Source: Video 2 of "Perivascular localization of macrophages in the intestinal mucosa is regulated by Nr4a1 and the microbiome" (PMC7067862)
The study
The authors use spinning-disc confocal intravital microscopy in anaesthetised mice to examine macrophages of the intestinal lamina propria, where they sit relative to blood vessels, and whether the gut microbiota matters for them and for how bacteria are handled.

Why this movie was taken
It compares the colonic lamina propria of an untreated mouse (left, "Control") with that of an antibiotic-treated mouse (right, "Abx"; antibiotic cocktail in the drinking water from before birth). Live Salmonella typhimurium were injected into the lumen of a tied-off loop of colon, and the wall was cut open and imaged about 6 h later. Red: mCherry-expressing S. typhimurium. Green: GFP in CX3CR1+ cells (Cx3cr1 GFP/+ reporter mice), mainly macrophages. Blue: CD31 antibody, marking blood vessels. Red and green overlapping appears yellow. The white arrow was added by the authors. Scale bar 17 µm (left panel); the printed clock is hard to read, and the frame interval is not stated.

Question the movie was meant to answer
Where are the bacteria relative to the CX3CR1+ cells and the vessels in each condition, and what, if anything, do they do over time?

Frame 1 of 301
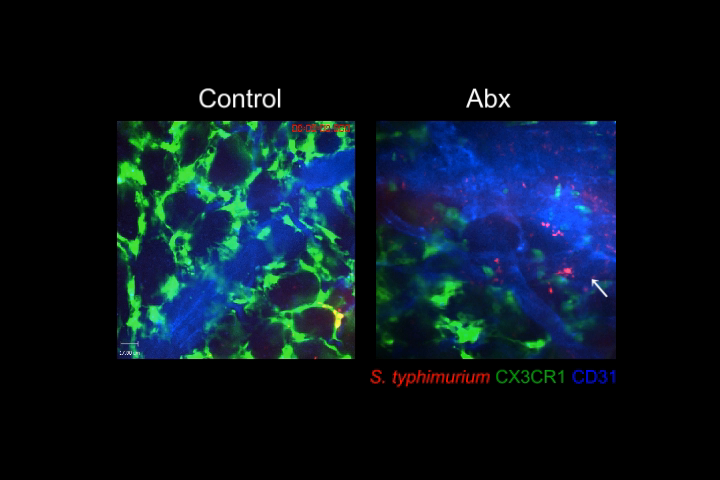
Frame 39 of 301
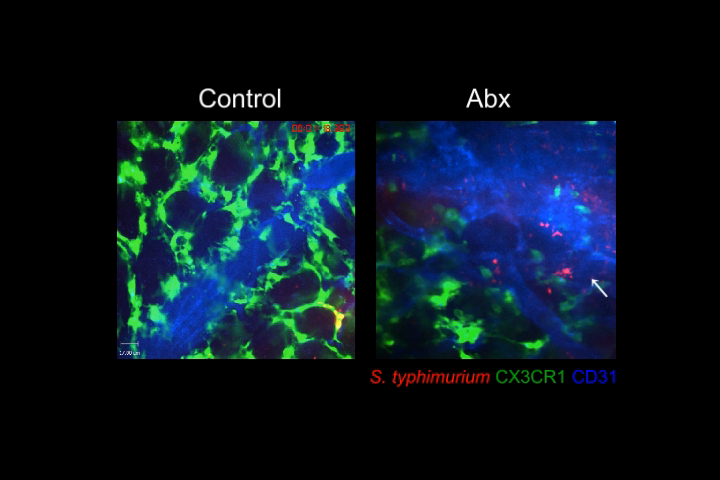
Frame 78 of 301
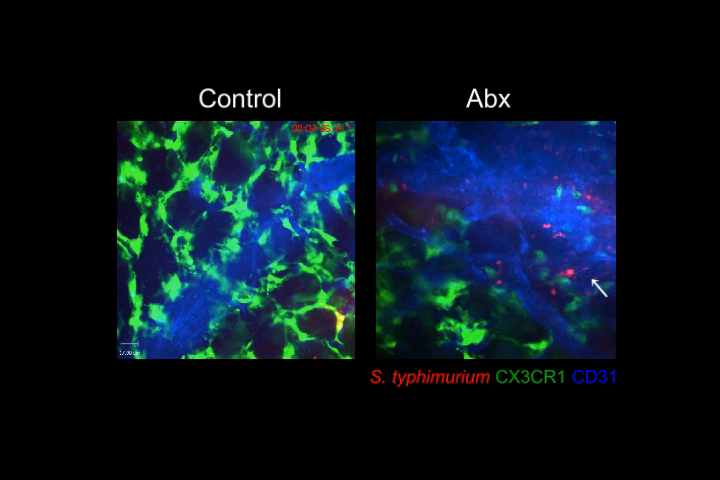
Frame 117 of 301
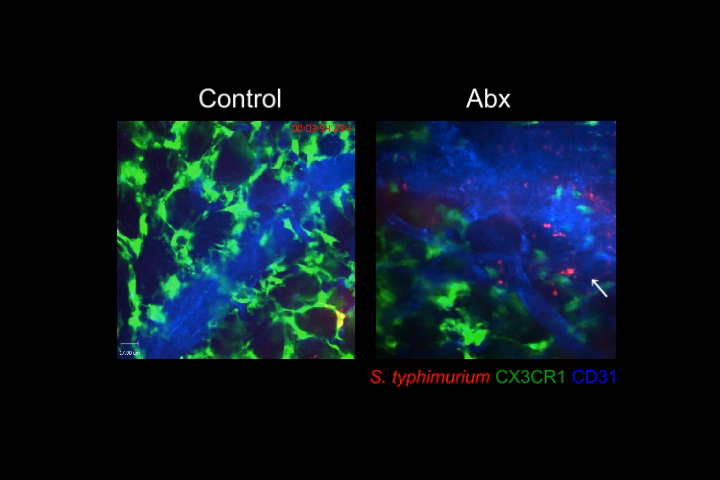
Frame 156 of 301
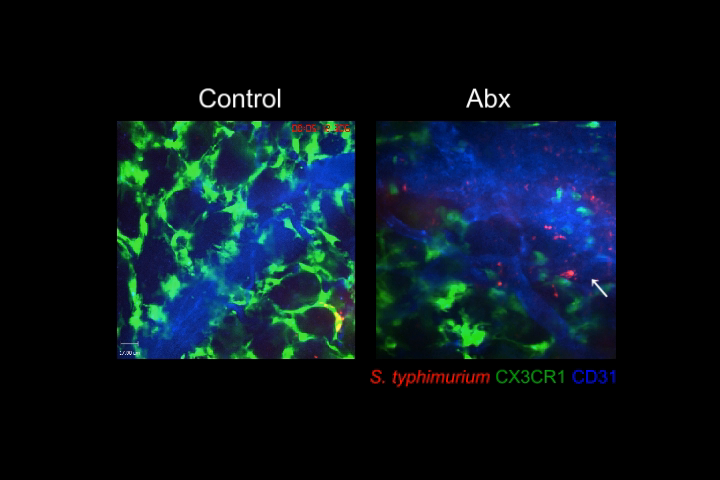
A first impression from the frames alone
A slim mCherry rod arrives abruptly, lies still for about a minute, then leaves while its neighbours stay put. Seen: a narrow rod appears beside the arrowed cluster (clear in frames 69 and 78), stays in place, and is absent from the sampled frames by about 95, while the cluster core persists. By the printed control clock, about 2 s per frame, it stays for about a minute. Inference: an object that comes and goes alone in an otherwise anchored population suggests a motile or transported bacterium that briefly lodges, for example stuck to endothelium in a small vessel, held in matrix, or extruded from an infected cell. Its alignment with a line leading from the cluster suggests a confined path. No vessel is resolved there, so vascular passage is not shown.

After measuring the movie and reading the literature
Single bacteria pause beside cluster, then vanish
In one antibiotic-treated mouse's colon, a small red object, probably one Salmonella, appears beside a fixed bacterial cluster, stays about a minute and vanishes between two images; a second object does much the same three minutes later, and the paper's Fig. 5i already shows that second one as a bacterium leaving into the blood.

Where a bacterium goes after it leaves cannot be told from this movie: it has one plane, no plasma dye and about 12 s between Abx images. What can be told is that something small does come and go.

Beside the arrowed Salmonella cluster a thin red rod appears in one image, stays for five, and is missing in the next (frames 64-93). If the control panel's clock applies, that is 48-72 s. It drifts with the tissue. The census also found a second object the first reader had not listed: around frames 256-285 a rounder object sits almost where the rod had been, jumps about 8 pixels outward and disappears. So there are two events, at one site, in one field of one mouse.

Focus is the obvious doubt, because the tissue creeps in depth. Yet of 3,341 spot comparisons in the Abx panel only six changed four-fold, all at this site. Of 1,880 comparisons of similarly dim spots, none elsewhere changed even two-fold, and the control panel gave 1 flip in 14,161. A tiny object at the edge of focus remains possible for the rod; the second object's sideways jump makes focus alone a poor account of it.

A correction changes the likely origin. I first reported no change in the cluster when the rod arrived; I had misread the series. Re-measured, the cluster loses about 4% of its red as each of the two objects appears, a loss matched in only 1 of 45 other steps, while two neighbours brighten slightly. That suggests shedding from the cluster. Against it, the first drop vanishes with the widest box and local background, the second comes from the cluster core and not the facing edge, and the cluster fades throughout. Shedding is therefore a lead, not a finding. Entry into blood, drifting or swimming in tissue, and carriage by an unlabelled cell are untested; CD31 here is haze without a resolved wall.

The paper already reports this kind of event at this cluster. Fig. 5i describes bacteria abutting the vasculature and disappearing into blood over 30 s. Its 30 s and 60 s panels match the second event, not the rod. By eye, landmarks in the 15 s panel match much earlier images than its neighbours do; I cannot say why.

Cell-borne Salmonella entry and spirochete arrest on endothelium are the nearest other results opened. What remains new is small: the rod itself, and the repetition at one spot. Plasma dextran, fast z-stacks and more fields would decide whether the cluster sheds bacteria and where they go.

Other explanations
1) Focal-plane change revealing a fixed object: about 20% for event 1. FOR: the tissue drifts in depth (green similarity to frame 76 falls to about 0.7) and small lateral jumps fall one image before arrival and at the last image before departure. AGAINST: 0 other spots flip at either step, and neighbours brighten slightly rather than swing; event 2's object moves 8 px sideways. A tiny object at the edge of focus is not excluded without z-stacks.
2) Carried by an unlabelled moving host cell: about 10%. FOR: non-GFP leukocytes are invisible here. AGAINST: no direct test.
3) Compression or display artefact: under 3%. Identical within each hold, present in five source images, moves with tissue.
Within real displacement, the two origins (shed from cluster; arrived from elsewhere) are sub-cases of the best explanation. The first reader's 'confined path' rests on 2 objects lying in a similar direction from the cluster: weak.

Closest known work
NEAREST: PMC7067862, the source (passages and Fig. 5 opened). Same field, same cluster, same kind of event, read as entry into blood. Left as new: event 1, and that the kind of event happens twice at one spot.
PMC11021425 (passages opened): Salmonella enters blood inside CX3CR1+ macrophages; the passages read rest on stained tissue, cell counts and in vitro assays, not in vivo dwell of single bacteria.
PMC6901223 (passages opened): infected phagocytes reverse-transmigrate in vitro; cell-borne.
PMC4686178 (passages opened): intravital Lyme spirochetes tether to, stick to and leave vessels; transient bacterial arrest is known, with another organism and the opposite direction.
Seven searches, read as titles and openings, found no intravital report of single-Salmonella dwell in lamina propria; a limited search.

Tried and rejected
CORRECTED: my first report said the cluster's red showed no step at the rod's arrival (18,540 to 18,280). I had misread the series; the correct step is 18,910 to 18,107. A check re-measured it with cluster-only registration, three boxes and two backgrounds; result mixed but mostly a drop. Shedding was raised from a rival at 10% to the leading origin.
Field-wide focus or noise: rejected by the spot-flip census. Control panel census, previously missing, now run: 1 of 14,161. Event 1 as the object in Fig. 5i: rejected on offsets and landmarks. Resolved vessel under the rod: not found. First red crop cut off the rod and was not used.
The control bacteria are mostly in macrophages, in a different mouse and field, so the control comparison does not test an antibiotic effect.

